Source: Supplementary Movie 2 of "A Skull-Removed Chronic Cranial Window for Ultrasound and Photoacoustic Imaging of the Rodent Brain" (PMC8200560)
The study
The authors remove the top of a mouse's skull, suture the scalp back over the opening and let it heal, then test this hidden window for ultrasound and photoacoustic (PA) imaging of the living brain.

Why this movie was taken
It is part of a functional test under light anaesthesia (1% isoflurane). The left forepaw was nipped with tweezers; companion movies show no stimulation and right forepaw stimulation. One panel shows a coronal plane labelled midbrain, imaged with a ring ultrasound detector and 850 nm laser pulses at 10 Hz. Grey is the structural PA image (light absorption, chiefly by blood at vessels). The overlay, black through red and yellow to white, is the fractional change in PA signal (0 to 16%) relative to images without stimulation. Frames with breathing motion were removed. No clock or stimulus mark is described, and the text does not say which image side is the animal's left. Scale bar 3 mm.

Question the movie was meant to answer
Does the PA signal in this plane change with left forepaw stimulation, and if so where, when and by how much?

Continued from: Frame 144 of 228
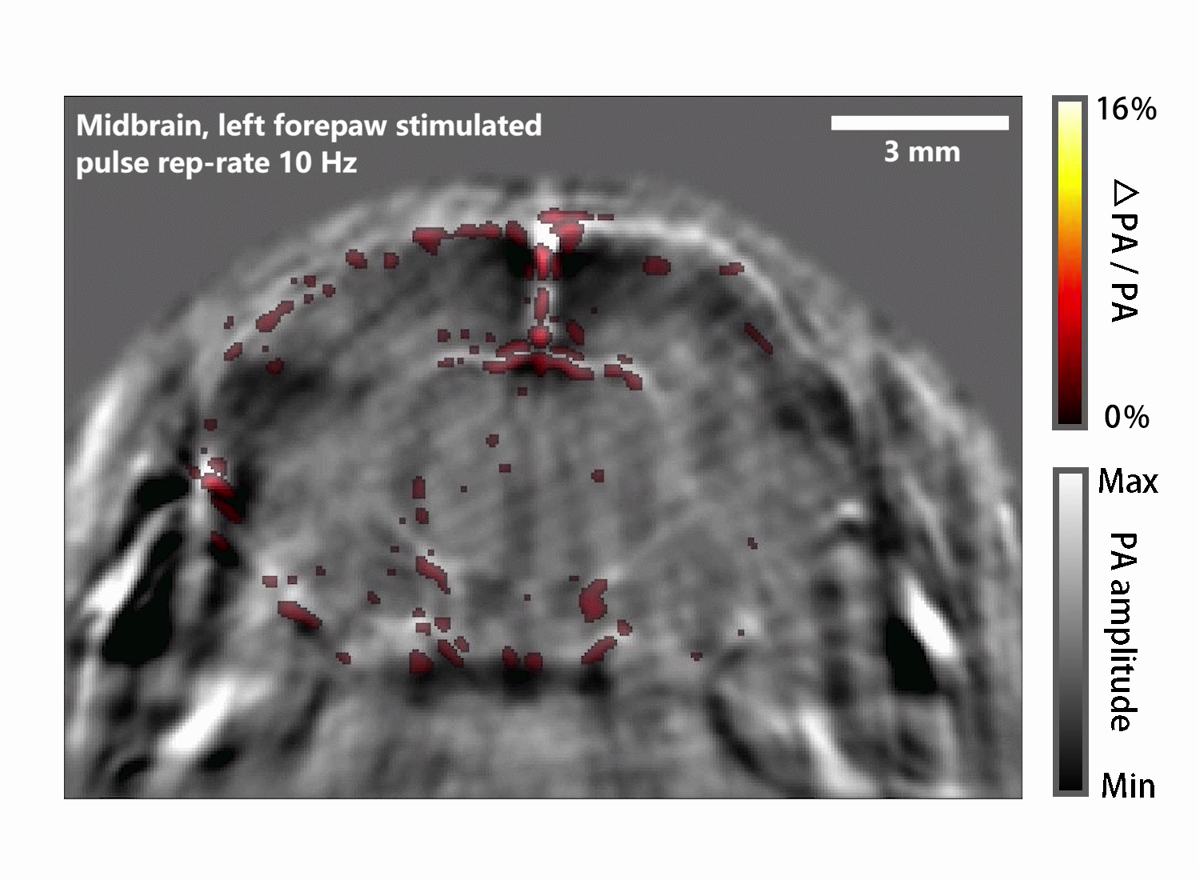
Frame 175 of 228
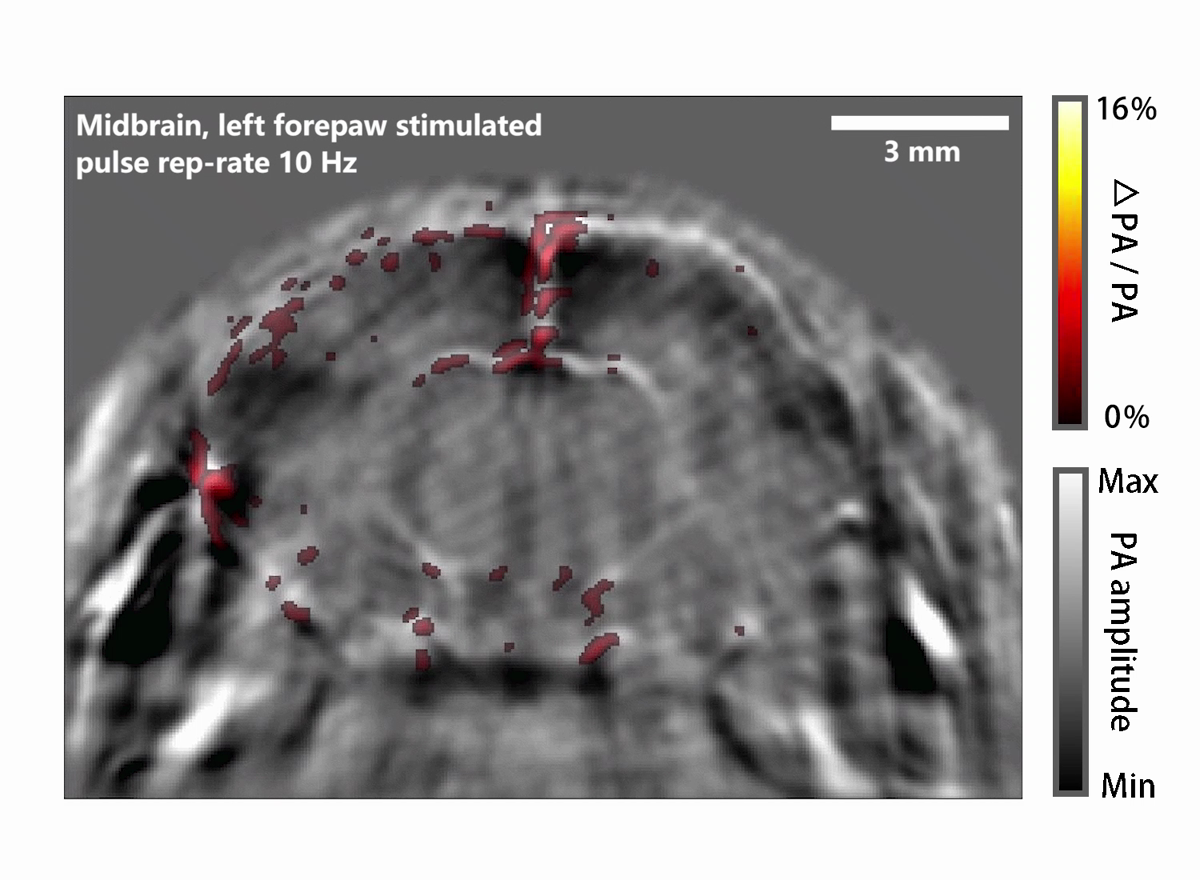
The blood signal stays low for most of this stretch, returning in partial rises that alternate between a one-sided and a midline pattern. After falling almost to reference, one partial rise brings the midline and lateral vessel to roughly 7-8%, and then two images are nearly empty. The lateral vessel next returns to about 7% with the same-side cortical surface; in the following image it drops to about 2% while the probable sagittal sinus and both halves of the arch rise. It then regains 7% as the far half of the arch fades, and dips and recovers once more. The midline column keeps a gain throughout this last sequence, for roughly half a second.

The swap argues against uniform laser-energy variation. A local gain in blood volume or oxygenation is possible, but the lateral vessel's gain lasts only single images. Pulses reaching the two beds at different phases, or a head that tilts between two positions, could make them alternate.

The dorsolateral cortex on the lateral vessel's side ends with a thicker cluster, while its counterpart has only specks. It returns together with basal patches, so it is not yet an independent forepaw response. The deep midbrain remains nearly silent.

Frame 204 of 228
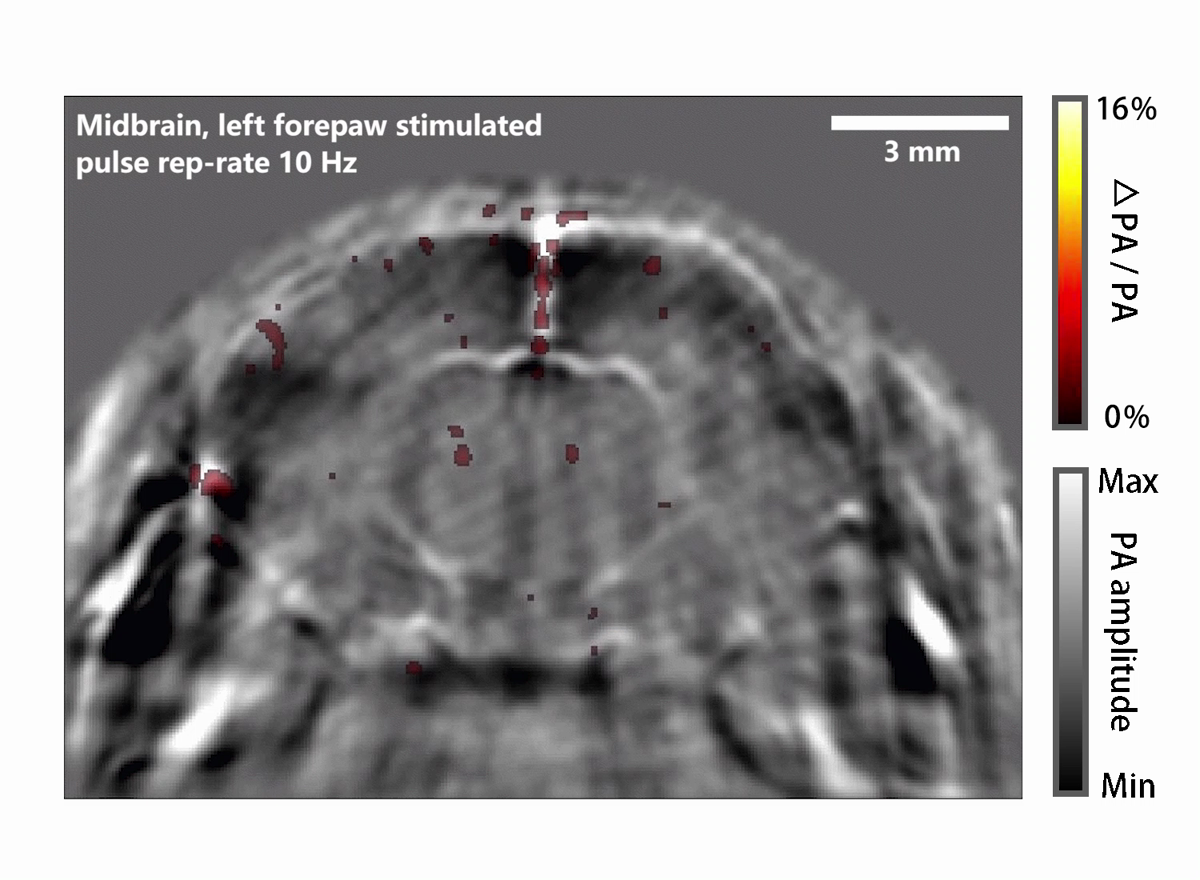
The blood signal rises briefly, is lost, and completes another full cycle back almost to reference, and its parts rise and fall separately, so still no forepaw response is sustained. The lateral vessel first touches roughly 9% with the same-side cortex and base. After a near-total loss, the probable sagittal sinus and arch recover first while the lateral vessel stays at reference. The lateral vessel then climbs over two images to roughly 10%, with the favoured cortical surface and base. It soon falls and that cortical string thins and partly returns, yet the sinus stays near 8-9% and the arch and base remain raised across the midline before they too collapse.

The section thus combines a midline-spanning pattern and a one-sided one, which a single laser-energy change cannot produce. Separate venous or arterial pulses could do so, as could two kinds of head movement. Gains above and below the arch are not evidence of a vertical shift by themselves, since a stronger vessel signal raises both its core and its borders.

A thin column gain, a lateral remnant and one small curved cortical patch persist. The few deep midbrain specks are isolated and mark no activated region.

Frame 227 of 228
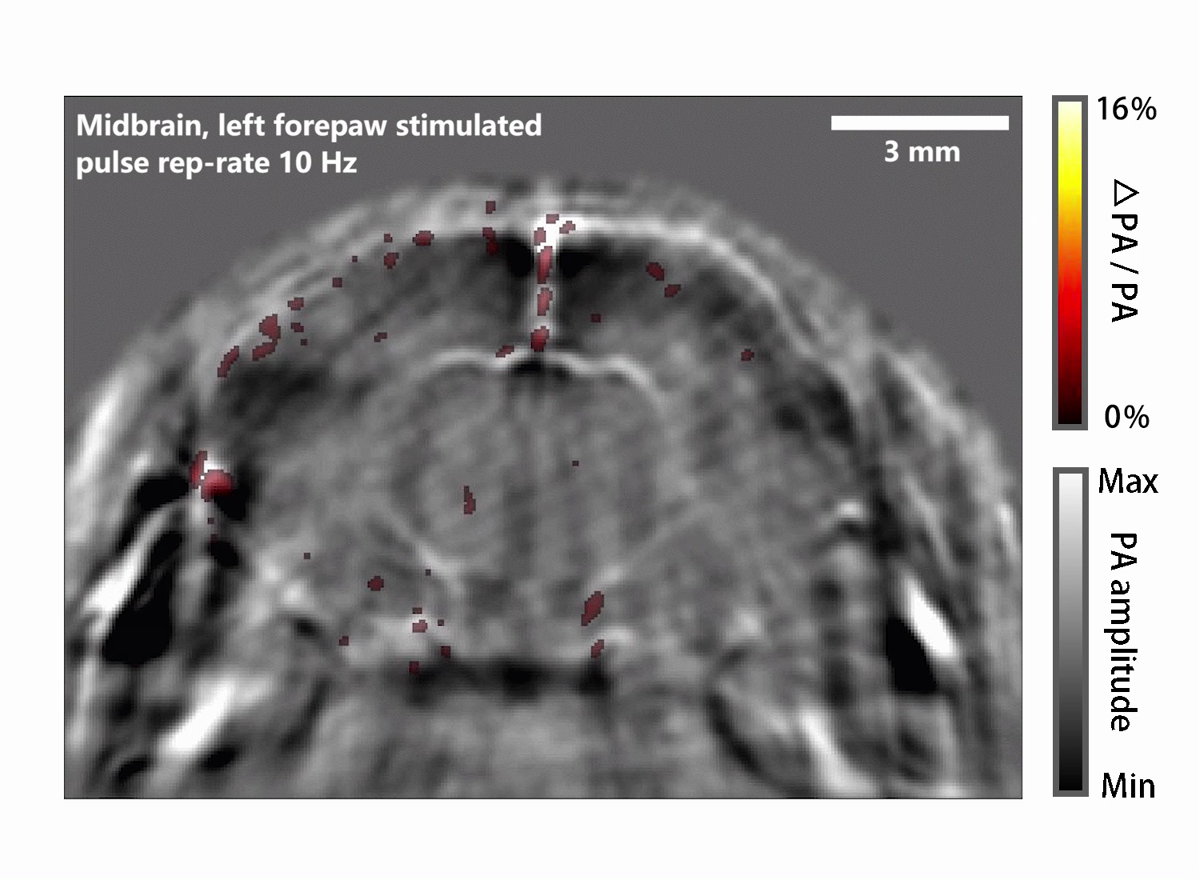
The blood signal runs through four more midline-led rises and ends near reference, so the movie closes without a sustained forepaw response. The probable sagittal sinus and arch rise, fall, then rise higher, with the sinus reaching roughly 12% and patches lining the brain base. Two smaller rises follow, the sinus at about 9% and then 7%, before the signal fades again. The lateral vessel stays at or below about 5%, so the midline pattern recurs without the strong one-sided one.

When the arch quiets, a thin gain of roughly 4-5% runs down the midline column. At the highest peak the column's gain is patchier but stronger, roughly 8%, so blood signal there is added to rather than replaced. A small increase in midline venous blood volume or oxygenation could therefore last through this stretch beneath the faster swings. It vanished at earlier low points, so recurring head positions or sampled pulsation remain possible.

The favoured cortical surface ends as a broken string and the midbrain as isolated specks. The PA signal therefore changes repeatedly along vessels. Such changes are nearly absent from the unstimulated companion, which points to the stimulation, but without stimulus timing the movie cannot say whether the nip acted through blood or through movement.

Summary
The mouse brain's blood vessels supply most of the PA contrast. From other work, neural activity dilates arterioles, bringing more blood and oxygenated haemoglobin over seconds. Here, blood signal instead switched repeatedly between near-reference and patchy rises. The probable superior sagittal sinus, midline column, arch, one lateral vessel, the same-side cortical surface and the brain base were involved from frame 1. Signal built by frame 10, held, then fell in one step at 18, rebounded at 21 and dipped at 23. Broader rises followed at frames 32, 45, 51, 81, 111 and 142 (the broadest), with collapses near 40, 54, 92, 114 and 144. From about frame 164, one-sided and midline-led patterns alternated, and the movie ended near reference. Beneath the swings, the raised area averaged about 7 mm² in the first sixth of the movie and under 4 mm² in the last. Each image is held for two or three frames, so there are about 90 images, roughly 9 s at 10 Hz plus removed breathing frames. Most collapses took one new image, too fast for arteriolar dilation to reverse. Movement linked to the nip, or a sampled and enlarged blood pulse, explains the speed better.

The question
Probably yes, but the cause is unsettled. PA signal rises mainly at the sinus, midline column, arch, one lateral vessel, same-side cortical surface and brain base. Most gains are 1-3%, peaking at roughly 11-12% in the sinus and lateral vessel (frames 45, 111, 142, 213). They come and go throughout, are already present in frame 1, and return near reference at frames 18, 76-80 and 155-160. Midbrain tissue shows only specks, which come and go with the vessels. The unstimulated companion stays below about 1.5%, with faint flicker mainly at the sinus and arch, so resting pulsation and laser noise are unlikely to explain these gains. With the right forepaw nipped, gains are similar in size but favour the opposite hemisphere's dorsal surface. The movie still lacks stimulus timing, known laterality and repeats; the resting recording was framed about 0.6 mm differently; and only increases are displayed. No sustained, focal forepaw response is visible.

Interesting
The favoured hemisphere follows the paw. Outside the midline, one side outweighs the other about fivefold here, in 84 of about 90 images; the right-paw recording favours the other side, and so does the right-paw hindbrain recording. Unequal vessel anatomy or fixed uneven light cannot reverse with the paw. A lateralised blood response could, and under isoflurane mouse paw stimulation raises oxygenated haemoglobin more on the contralateral side (PMC7283916). Head tilt from pulling a paw could too. I am fairly sure of the reversal, but not of its cause. Mark laterality, use a touch-free stimulus such as a heat pulse, alternate paws in repeated trials and register the images.

The one-sided and midline patterns alternate: near frames 164-171 the lateral vessel and the arch take turns, and the rises after frame 204 are midline-led. They could be separate pulses or two head movements. Gains follow strongly absorbing vessels and show no sideways edge pattern, so a simple sideways shift is unlikely, but tilt or a change of imaging plane is not excluded. Record ECG and breathing, measure displacement and monitor laser energy.

Known paw responses under isoflurane peak over many seconds (about 20 s in PMC7283916), whereas this recording spans about 9 s and its signal declines. It may have caught only part of a slow response, or the decay of an arousal response, which can dominate under isoflurane and involve both hemispheres (PMC6646328); confidence is low. Longer, timed multiwavelength PA with Doppler flow would separate oxygenation, blood volume and motion.

